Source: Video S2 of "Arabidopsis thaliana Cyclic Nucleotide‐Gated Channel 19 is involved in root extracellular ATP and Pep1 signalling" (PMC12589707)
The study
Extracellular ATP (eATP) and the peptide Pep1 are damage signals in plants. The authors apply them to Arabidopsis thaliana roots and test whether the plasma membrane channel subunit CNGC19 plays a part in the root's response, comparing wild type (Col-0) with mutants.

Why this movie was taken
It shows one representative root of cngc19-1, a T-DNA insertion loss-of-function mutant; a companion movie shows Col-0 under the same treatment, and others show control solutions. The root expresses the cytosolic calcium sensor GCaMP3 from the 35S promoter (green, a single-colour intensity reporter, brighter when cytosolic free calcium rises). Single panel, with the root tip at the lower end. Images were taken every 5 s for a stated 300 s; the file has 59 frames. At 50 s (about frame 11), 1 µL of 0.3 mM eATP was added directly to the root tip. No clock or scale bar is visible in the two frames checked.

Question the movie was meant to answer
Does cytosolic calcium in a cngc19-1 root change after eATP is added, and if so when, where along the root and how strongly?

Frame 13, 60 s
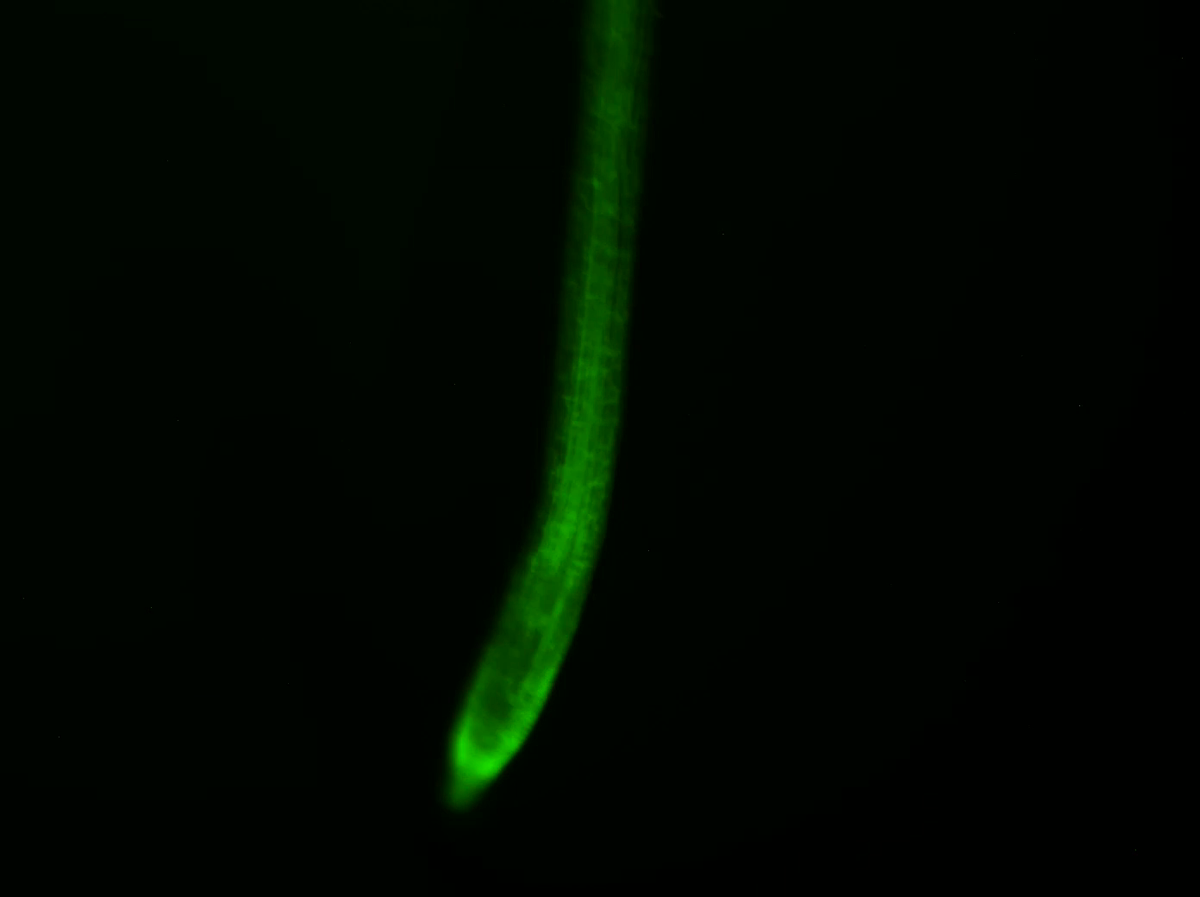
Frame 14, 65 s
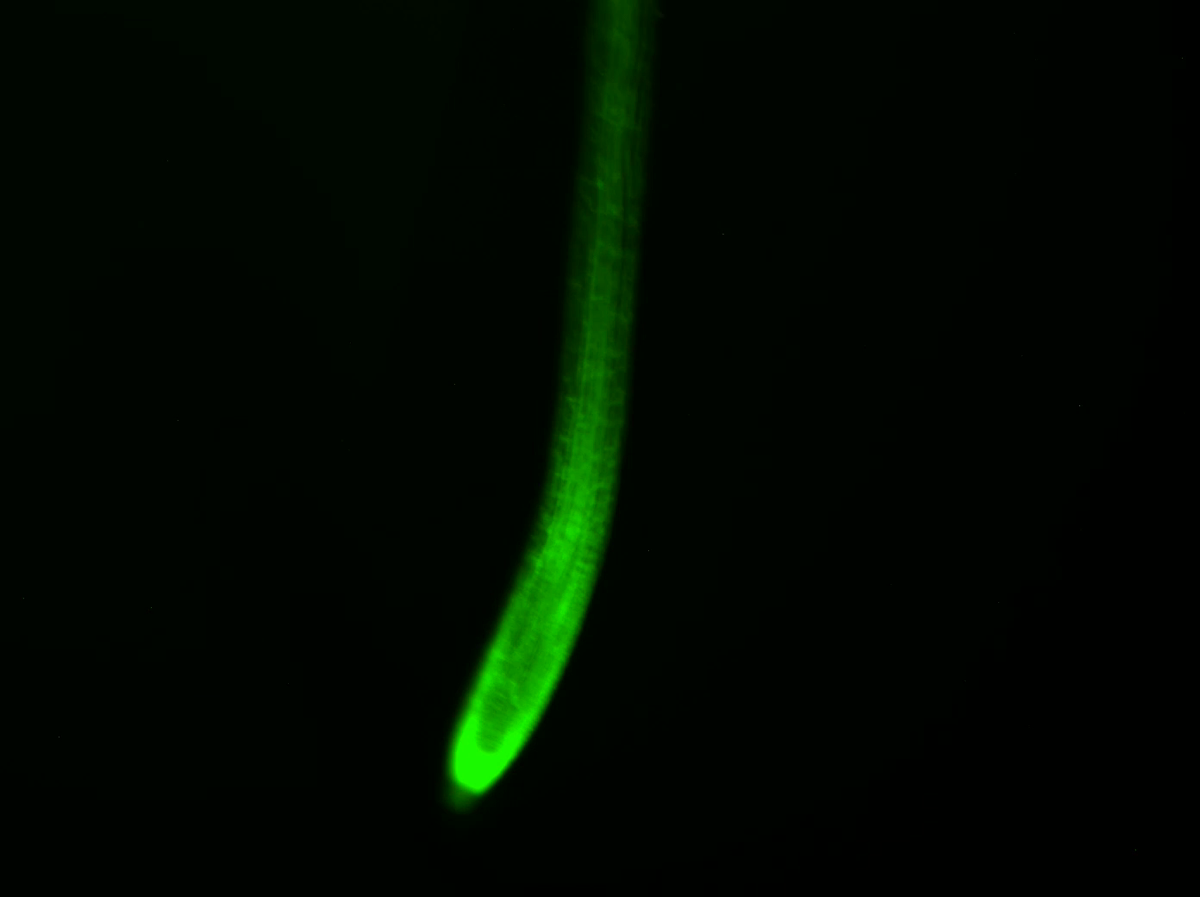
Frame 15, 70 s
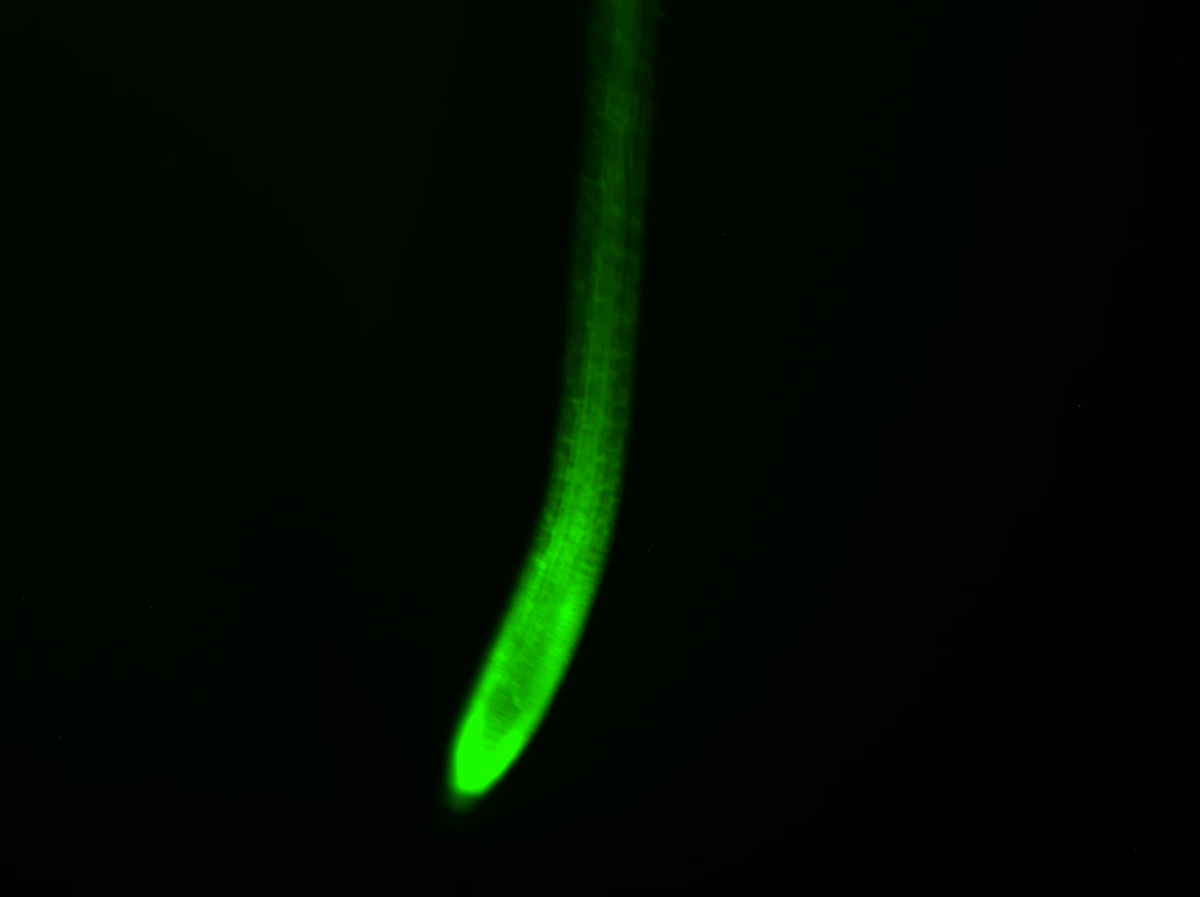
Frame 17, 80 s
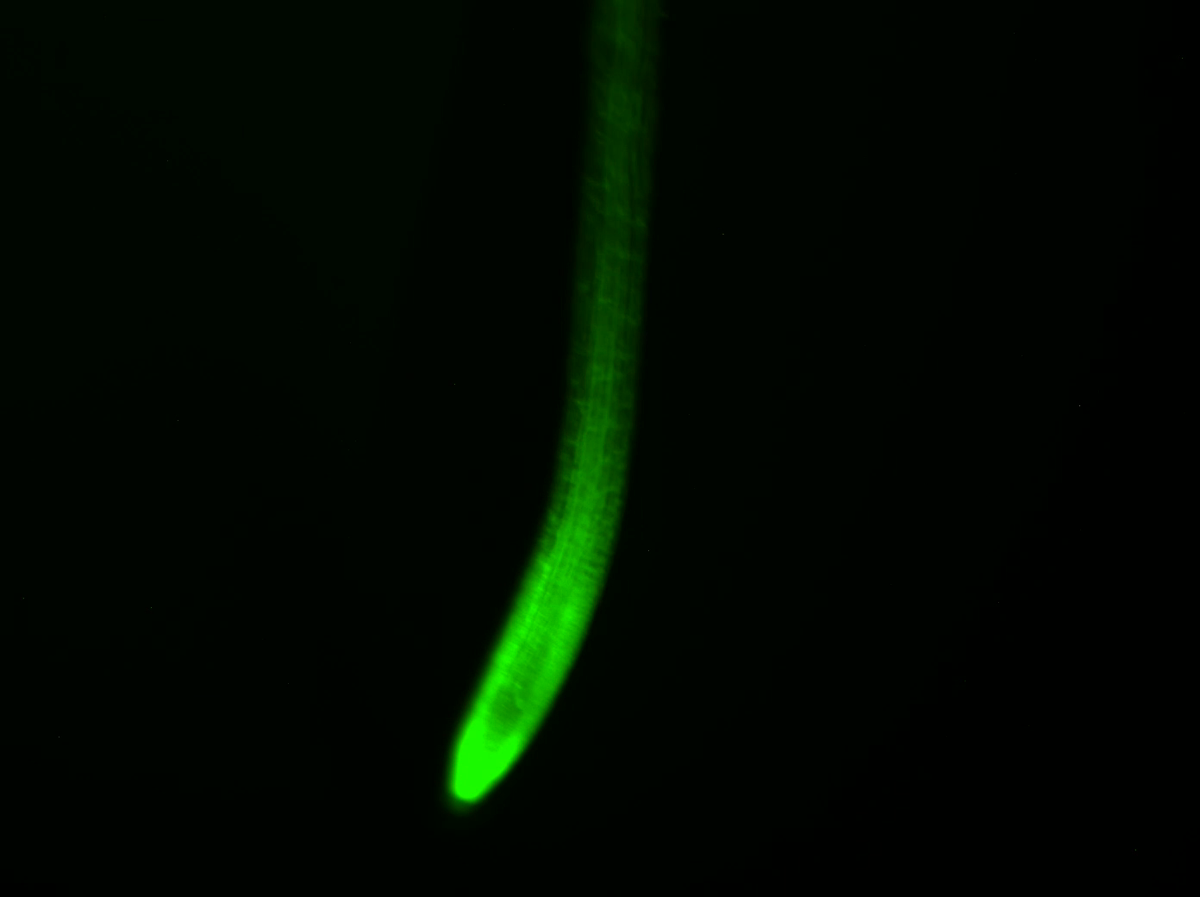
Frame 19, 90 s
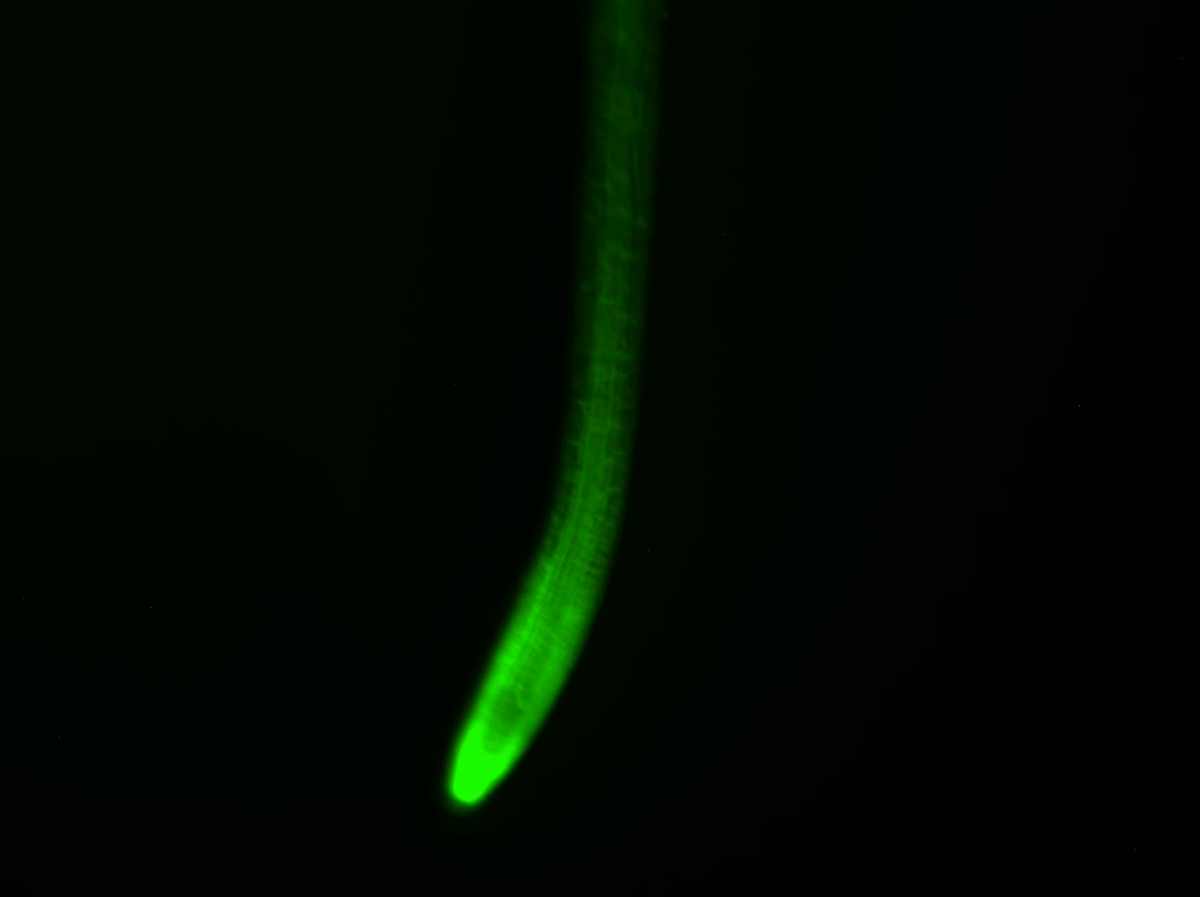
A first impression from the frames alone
The outermost cap at the treated apex is skipped at first, then responds late and long. Frames: at 60–65 s the shell behind the apex becomes very bright while a cone of outermost tissue stays dim. That cone fills in only after about 70 s and peaks near 105–110 s (notes), when the meristem is already recovering. A drop placed on the tip should reach these cells first. Inference: the outermost cap cells may have less receptor or channel, mucilage or surface nucleotidases may delay ATP, or the signal may arrive from inner cells. Old cap cells close to being shed may also respond differently.

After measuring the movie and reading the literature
Root's outermost tip cells respond last to ATP
In both ATP-treated Arabidopsis roots that were filmed (one mutant, one wild type), the calcium signal lit up the sides of the root cap first and then crept to the very tip, where the outermost tissue responded roughly 15 to 35 seconds after the tissue just behind it; whether the cells are slow or the drop simply reached them late was not tested.

What caused the late tip could not be tested: no movie carries a tracer of the drop, an unclipped sensor or a receptor or cell-junction test. What is seen is the order.

In the mutant root the tissue just behind the apex brightens abruptly after ATP, while a terminal cone stays dim and fills later. At 65 s the shell 26-40 px behind the apex is clipped, yet the last 8 px are near resting level. Half-rise lengthens from 61 s in the shell to 78, 86 and 97 s at 8, 4 and 0 px. The bright boundary walks tipward at about 2-3 micrometres per second (scale borrowed), while the silhouette hardly moves. The 105-110 s peak holds about 4 px from the edge; deeper cap is clipped, and glow from it lengthens the delay at the edge.

The wild-type ATP root is cleaner. At 65 s the cap flanks blaze, the core and terminal cone are near rest, and a sharp front then crosses the cap to its end by about 90 s. At a fixed pixel the delay there is only about 7 s, because the tip image shifted; that shift continued to 80-85 s, so liquid may still have been settling. The Pep1 root shows the same order much later: flank 140-160 s, columella peak about 220 s, one terminal patch after about 230 s. Thus 3 of 3 agonist roots, 2 of 2 with ATP; 0 of 3 NaCl or control movies, one of which was not zoomed. The Pep1 root argues weakly against ATP breakdown as the sole reason.

The reader assumed that the drop meets the outermost cells first. In 5 of 6 movies the earliest rise is at the shootward end, which allows late delivery; against that, the tip image dims or shifts by 50-60 s. Late delivery or mucilage is now my leading explanation, ahead of a relay through cap cells.

The source text and Fig. 1 do not discuss the cone, though the '60 s' panels contain it. Supplement legends and methods were read, but the images of Figs S1, S2 and S5 remain unseen, with no calls left. Nearest known: light-sheet work with lateral root cap first, then spread to deeper tissue (PMC3797704, a check, passages only). What remains new is the lag of the terminal cap, not found in ten searches of open papers.

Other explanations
1) Late arrival at the apex. For: in 5 of 6 movies (all but S8) the earliest rise is at the shootward end of the field at about 55-65 s, in NaCl too, so liquid may spread from there, or mature cells may answer touch sooner; S1 tip image moves until 80-85 s. Against: tip images are already displaced by 55-60 s in S1, S4, S6 (769 to 776, 778 to 791, 767 to 777 px) and S2 dims by about 25-30% at 50 s, suggesting liquid on the apex. About 45% with mucilage. 2) ATP destroyed by surface enzymes as the main cause. Against: Pep1 gives the same order in 1 of 1 root, though much more slowly, so its cause may differ. Not excluded. 3) Fewer receptors or slower outer cells: about 20%; simple lack of sensor is contradicted in S1, where the cone glows at rest and clips by 85-90 s. 4) Spreading glow of a clipped shell: contributes in S2; in S1 a sharp edge crosses tissue near resting level. About 10% as whole cause. 5) Drift or focus: the S2 front moves 27 px while the silhouette moves 4-5 px. 6) CNGC19 defect: Col-0 shows the pattern (1 of 1 root); genotype difference in speed cannot be judged from one root each. My earlier use of meristem sharpening as a sign of liquid is withdrawn: sharpness jumps at 60 s in S2 and 65 s in S1, together with the calcium rise.

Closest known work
Nearest: PMC3797704 (Costa 2013; opened, passages only): light-sheet cameleon, 0.1 mM eATP in the bath; lateral root cap first, then deeper tissue and transition/elongation zones ('percolation'). Same: flank of the cap leads and the rise spreads. Left as new: the terminal cap lags, and a front runs toward the tip; its movies were not viewed, so they may already show it. PMC10286661 (Matthus 2022; opened, passages): same group and sensor; apex gives first peak, apical ATP drives a shootward wave; one ROI for the first millimetre. PMC6943698 (Matthus 2020; opened, passages): apex first, large share of lateral root cap and meristem; no apex-last statement found. PMC7503278 (Krogman 2020; opened, passages): columella GCaMP3 responds to ATP like whole-root lines; no order within the cap found. PMC7154840, PMC9245187, PMC13436564 (outer cap release, outer cap cell change, root cap cuticle): search abstracts only, not opened.

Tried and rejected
Drift as cause in S2: silhouette 4-5 px against front 27 px. Sensor-less dead cone: contradicted in S1. Mutant-specific pattern: contradicted by S1 (1 root). Log F/F0 kymographs and fixed-pixel traces are unreliable in the last ~20 px, since the tip image shifts when the drop lands; the apparent apex jumps in S3 and S4 at 55-60 s are best read as this shift, with no cap front by eye in S3. The S2 'flank R' trace in a check lies at the root's edge and was not used; the S6 tip traces also contain the 50-60 s shift. S8 shows a brightening behind the tip that moves away from it, opposite to the front described here; not a cap front, cause unknown. Sharpening as a test of liquid arrival: withdrawn.

